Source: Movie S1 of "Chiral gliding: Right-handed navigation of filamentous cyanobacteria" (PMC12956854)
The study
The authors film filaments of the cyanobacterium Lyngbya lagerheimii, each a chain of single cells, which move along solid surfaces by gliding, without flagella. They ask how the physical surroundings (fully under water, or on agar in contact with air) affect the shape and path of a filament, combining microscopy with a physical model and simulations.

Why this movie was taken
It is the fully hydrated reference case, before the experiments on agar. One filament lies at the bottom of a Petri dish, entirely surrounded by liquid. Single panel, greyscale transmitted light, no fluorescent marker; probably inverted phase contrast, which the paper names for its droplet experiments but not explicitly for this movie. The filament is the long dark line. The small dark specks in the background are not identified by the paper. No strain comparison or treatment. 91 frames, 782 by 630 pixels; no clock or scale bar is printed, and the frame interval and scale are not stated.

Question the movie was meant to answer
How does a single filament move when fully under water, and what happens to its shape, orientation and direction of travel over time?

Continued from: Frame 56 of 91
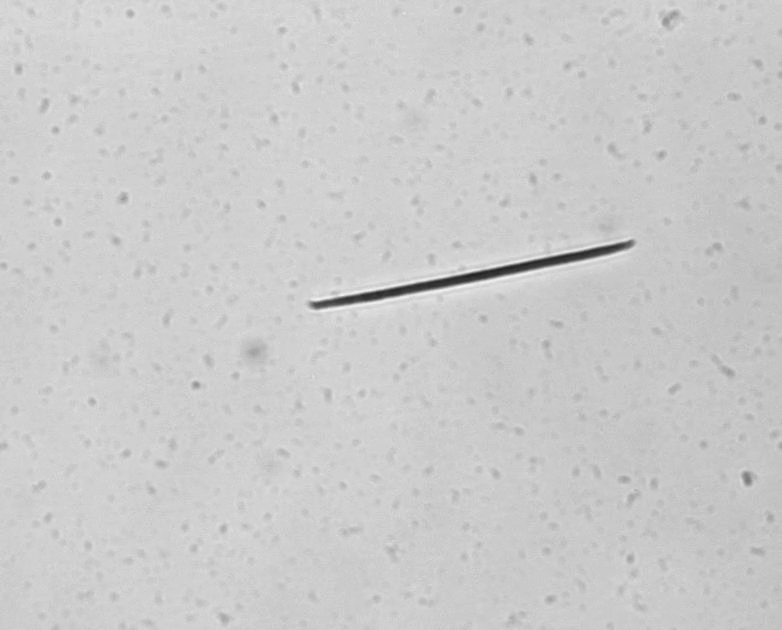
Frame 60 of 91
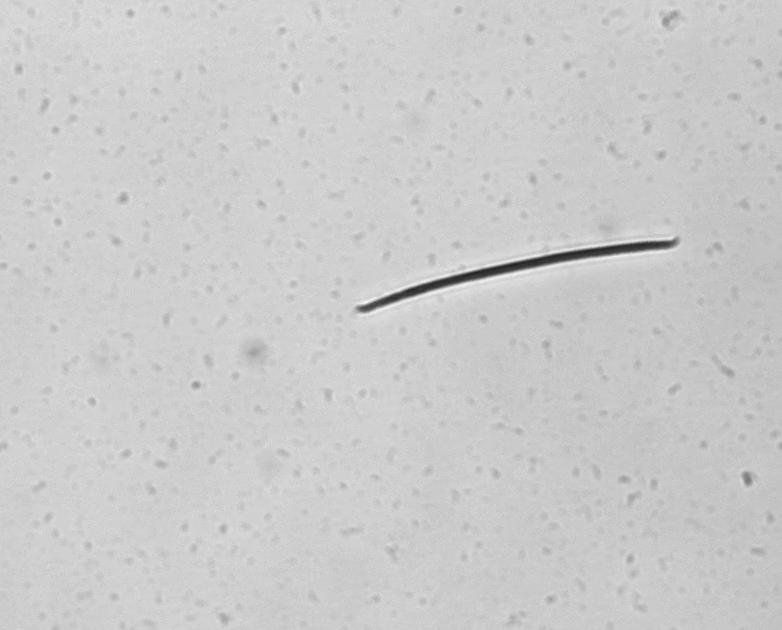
The filament reverses once more: between frames 56 and 57 it turns back, and the end that led from 9 to 48 leads again. It has regained about one-seventh of its length by 60. The first step is less than half the size of the second, probably because the turn itself falls inside it. No stalled frame is seen, and length hardly changes, so the cells again switch thrust quickly and nearly together.

The usual arch returns with this direction. The body is bowed very slightly the opposite way at 57, arched by about one width at 58, only faintly arched at 59, then arched by a little over one width at 60. The leading hook alternates with it, opposite to the arch. As the arch forms, the middle shifts to one side and both ends to the other, while the filament as a whole advances roughly along its axis. This fits a pre-curved chain rolling as it glides, with a turn of perhaps two frames.

Deep arches on one side therefore go with this end leading, which supports a shape bias tied to travel direction; surface contact and roll handedness might set it together. Coarse sampling or active bending could produce the same bias. The axis ends one to two degrees more tilted than before this backward run started to turn, so little heading changes in the turn itself.

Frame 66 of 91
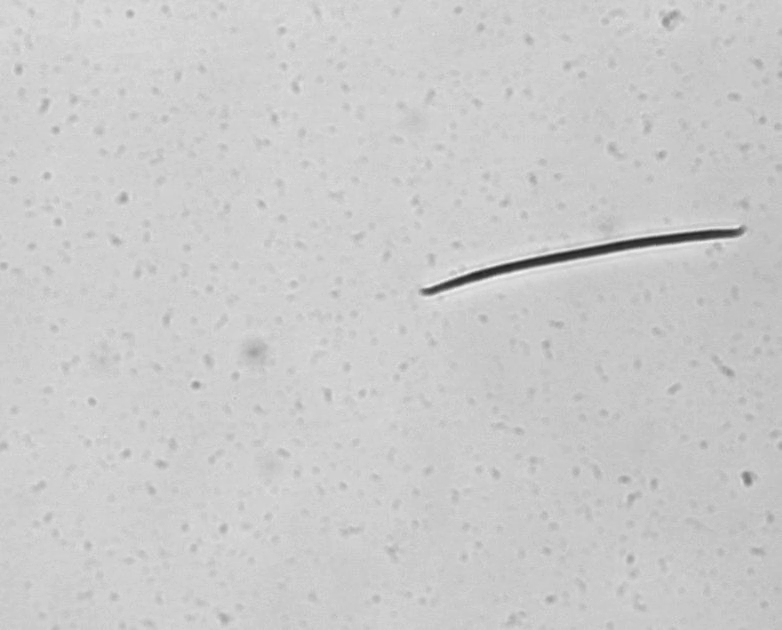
The filament keeps gliding with the same end leading, covering about one-fifth of its length in six frames at constant length, with the last step somewhat longer. It moves close to its own axis, which wobbles by only about a degree, so the cells' thrust stays coordinated and no further reversal follows.

The shape cycle is now unusually regular: the body is arched by about one filament width or slightly more at 60, 62, 64 and 66, and about half as deeply at 61, 63 and 65. The leading hook points opposite to the arch in every deeply arched view, flips at 61 and is almost straight at 63 and 65. Such fading is expected if the filament rolls steadily with a period slightly different from two frames, which revives the period I set aside at frame 28. The chain would then advance two and a half to three filament widths per turn, as if on a screw path. The distance matters more than the frame count in that picture, so the cycle should lose step with the frames whenever the speed changes. A faster roll or regular flexing could look the same. The arch's one-sidedness may partly reflect this sampling, besides surface contact or travel direction.

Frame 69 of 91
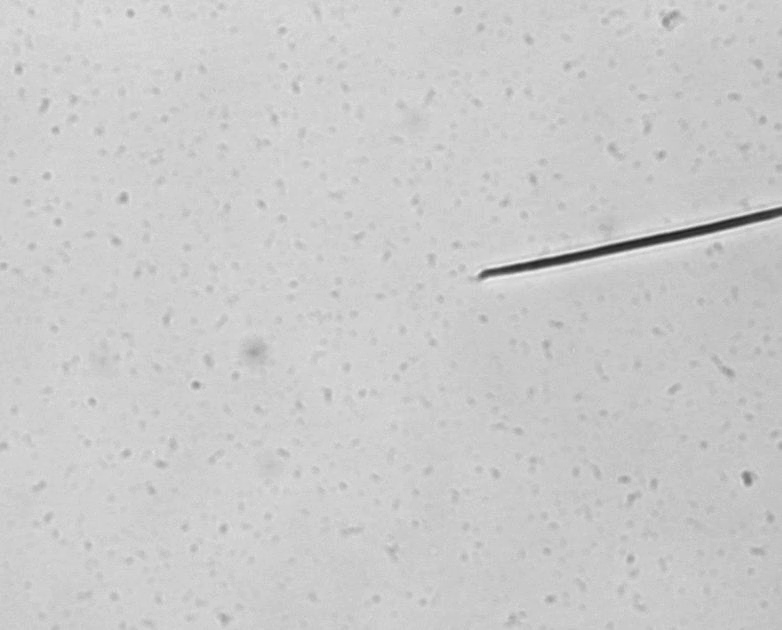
The filament speeds up. Its trailing end advances by nearly one-fifth of the filament's length in three similar steps, whereas the previous fifth took six frames. The same end leads, but it moves out of view by frame 68, so constant length can no longer be checked. The cells are probably delivering more net thrust, or surface adhesion has weakened.

As it accelerates, the alternation between deeply and weakly arched shapes breaks down. The arch persists at 67, is shallower at 68 and nearly gone by 69, when the trailing hook has switched sides. If the advance per turn is fixed, as on a screw path, nearly doubling the gliding speed would shorten the roll to about one frame, and sampling would make it look slow. That fits coupled propulsion and rolling, with the roll set by distance and not by time. A genuinely slower roll, with the filament slipping forward, or active bending remains possible.

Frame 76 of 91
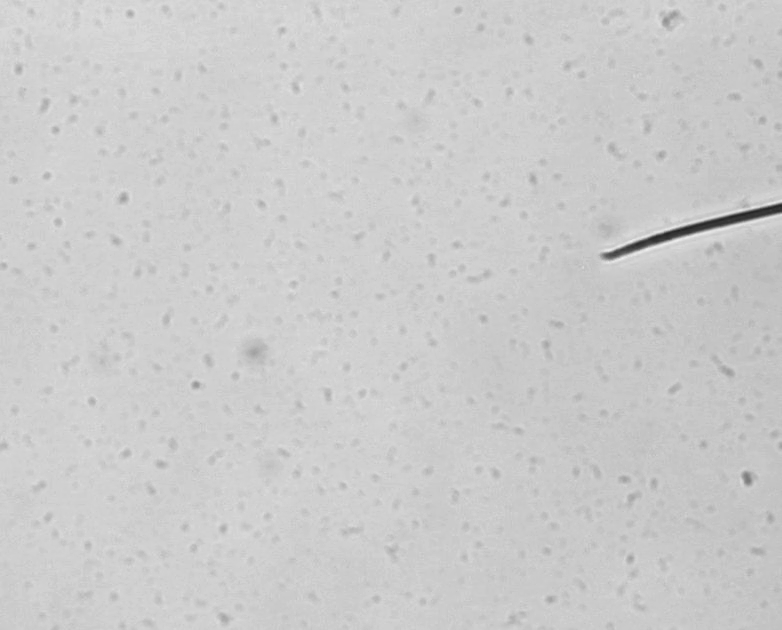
The filament keeps gliding the same way with no stall or reversal, but it gradually slows. Its trailing end advances about two and a half filament widths in each of the first two steps and just under two in each of the last two. It has lost about a quarter of its top speed but still moves faster than at 60–65. Net thrust is probably easing or drag increasing. The front is out of view, so its behaviour cannot be checked.

The visible rear bows slightly the opposite way at 70 and arches to the usual side by 71 and more at 73. It is nearly straight at 74 and 75, then arches again at 76. The tail hook bends against the arch at 73 and 76 and to the other side at 74, as expected of a pre-curved chain rolling as one body. A roll of about one and a half frames would also look like this three-frame repeat. At the present speed it would give roughly the same advance per turn as I estimated at 66, supporting a screw path. One repeat is thin evidence, and slower rolling or active bending could look the same.

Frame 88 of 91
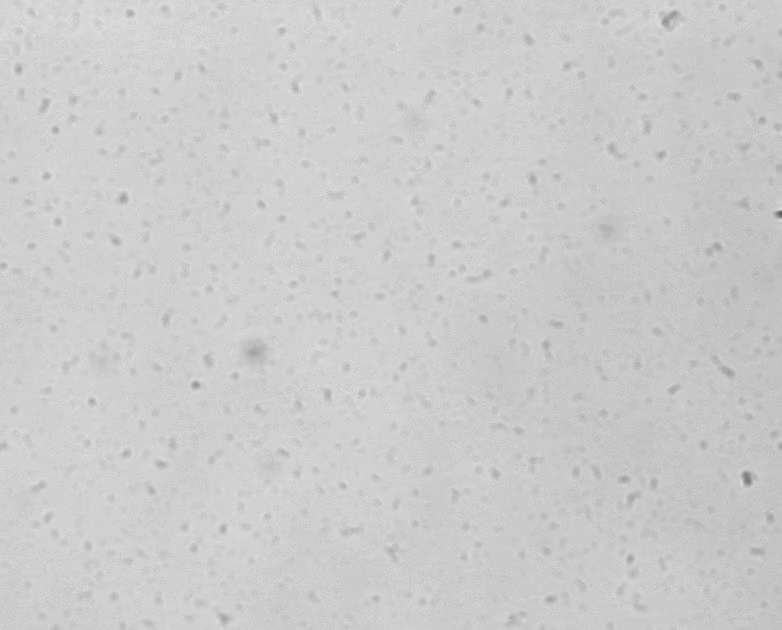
The filament keeps gliding lengthwise without a stall or reversal until only its tail tip remains in view. The tail advances about 21 filament widths in 12 frames. Its pace fluctuates around 1.8 widths per frame, dips to about 1.3 between 82 and 83 and recovers to about 2 by 86. The slowing I described at frame 76 was therefore part of a fluctuation, probably in net thrust or surface drag. The tail's course runs close to the rear's overall axis, so the chain still moves along itself with little sideways slip.

The rear is straight at 78, arched at 79, nearly straight at 80, and arched again at 82 and 84, with the tip hooked against the arch at 79, 82 and 84; the hook has switched sides at 86. The three-frame repeat of 73 and 76 thus continues to 82, and the next arch comes after only two frames. On a screw path this is what the distances predict: the filament advances between five and six widths from one arch to the next at 76, 79 and 82, which would be two turns, and about three widths from 82 to 84, one turn. This strengthens the idea that rolling is geared to gliding, although only the tail is visible and active bending is not excluded.

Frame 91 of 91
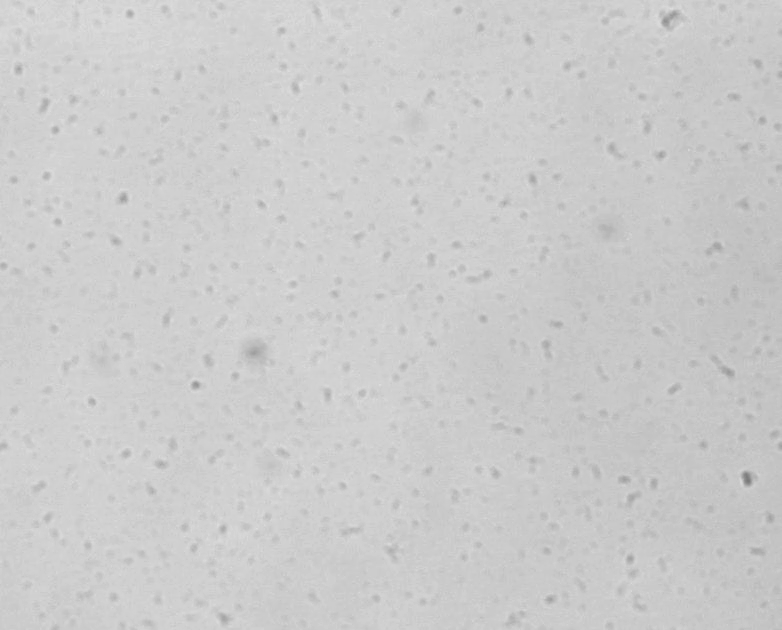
The filament glides completely out of view: its tail tip is still there at frame 88 and gone by 89. It does not come back through frame 91, so there was no reversal straight after the exit large enough to bring the tail back into view. Speed, rolling and any later reversal can no longer be followed.

No track is visible where the chain passed. This does not exclude slime secretion, because unstained, hydrated polysaccharide has little contrast. The background specks stay in place, so there is still no sign of flow carrying material along the floor.

Over the whole movie, the submerged filament behaves as a cohesive, gently curved rod. It glides close to its own axis and reverses repeatedly without turning around: at frames 8–9, 48–49 and 56–57, with one short, weak backward excursion at 34–37. Either end can lead. Its heading wobbles by a few degrees as the shape changes and turns by about ten degrees overall. Its repeatedly changing arch and hooks probably reflect rolling geared to gliding, with the side of the arch depending on which end leads, but active bending is not excluded.

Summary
The *Lyngbya* filament is a chain of cells that glides on the dish floor as one cohesive, gently curved rod. It moves along its own axis and repeatedly changes direction without turning around. It first travels with the end hooked in frame 1 trailing, then reverses between frames 8 and 9, so the hooked end leads. It backs up briefly and ever more slowly at 34–37, stalls, and resumes by 39. After slowing almost to a halt at 47–48 it reverses again, runs back by over a third of its length until 56, and turns forward once more by 57. It nearly doubles its speed at 66–69 and leaves view by 89.

Length stays constant while both ends are visible, and the chain never buckles, even at reversals. Arch and end hooks change repeatedly, almost certainly in large part because the filament rolls about its axis as it glides: the cycle follows the distance travelled, with one turn per roughly three filament widths, better than it follows the frame count. Active bending is not fully excluded.

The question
The movie answers this well for one filament. A submerged filament glides lengthwise, and either end can lead; it reverses by switching its leading end (8–9, 48–49, 56–57, and the aborted excursion at 34–37). Its pace is usually one-thirtieth to one-twentieth of its length per frame. Its shape stays close to straight, alternating between an arch up to just over one filament width deep (60) and nearly straight or faintly opposite bows (25, 28, 43, 54), without buckling or looping. Its orientation wobbles by a few degrees with the shape and turns by about ten degrees in all: the axis is tilted about 1 degree in frame 1, 5 in 11, 4 in 32, 9 in 37 and 47, 12 in 60 and 11 in 66, all arched views. One filament, no time or length scale, and coarse sampling leave absolute speed, reversal rate and generality unresolved.

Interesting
1. Reversals differ in quality. Those at 8–9 and 56–57 take about one frame interval, the one at 48–49 follows a near-halt, and the 34–37 excursion fades and is aborted. Cells may switch thrust imperfectly together, or adhesion may interfere. In another gliding cyanobacterium most reversals are quick but some stoppages are long, and fast reversal needs coordinated cells (PMC12286601). I am confident of the difference, not of the cause. Fast imaging with traction measurements or surface markers could map thrust along the chain.

2. Rolling appears geared to gliding. Shape freezes during both stalls, arches at 60–66 recur every second frame, and when the speed changes the cycle changes with it while the advance per turn stays near three widths. A companion movie by the same authors shows surface marks crossing a filament as it glides, with a pattern that repeats about every two and a half widths, and coupled rotation is measured in another species (PMC12286601). Confidence in rolling is high, in a strictly fixed pitch moderate, since faster rolling could be undersampled.

3. The arch depends on which end leads. Deep arches to the usual side accompany runs with the hooked end leading (11–33, 39–48, 58–67), whereas the body is nearly straight or bowed the other way with the opposite end leading (2–8, 51–56). If the roll reverses with thrust, floor friction might bend the chain the other way. The pattern holds in each long run; the mechanism is a guess. Side-view or high-speed imaging would test it.

4. Heading changes mostly around reversals and backward runs. In similarly arched views it shifts by about four or five degrees across 1–11 and 32–37 and by three across 47–60, but little from 11 to 32, 37 to 47 or 60 to 66. Reversals might let the contact with the floor be reset. Three episodes in one filament make this suggestive only; tracking many filaments would test it.

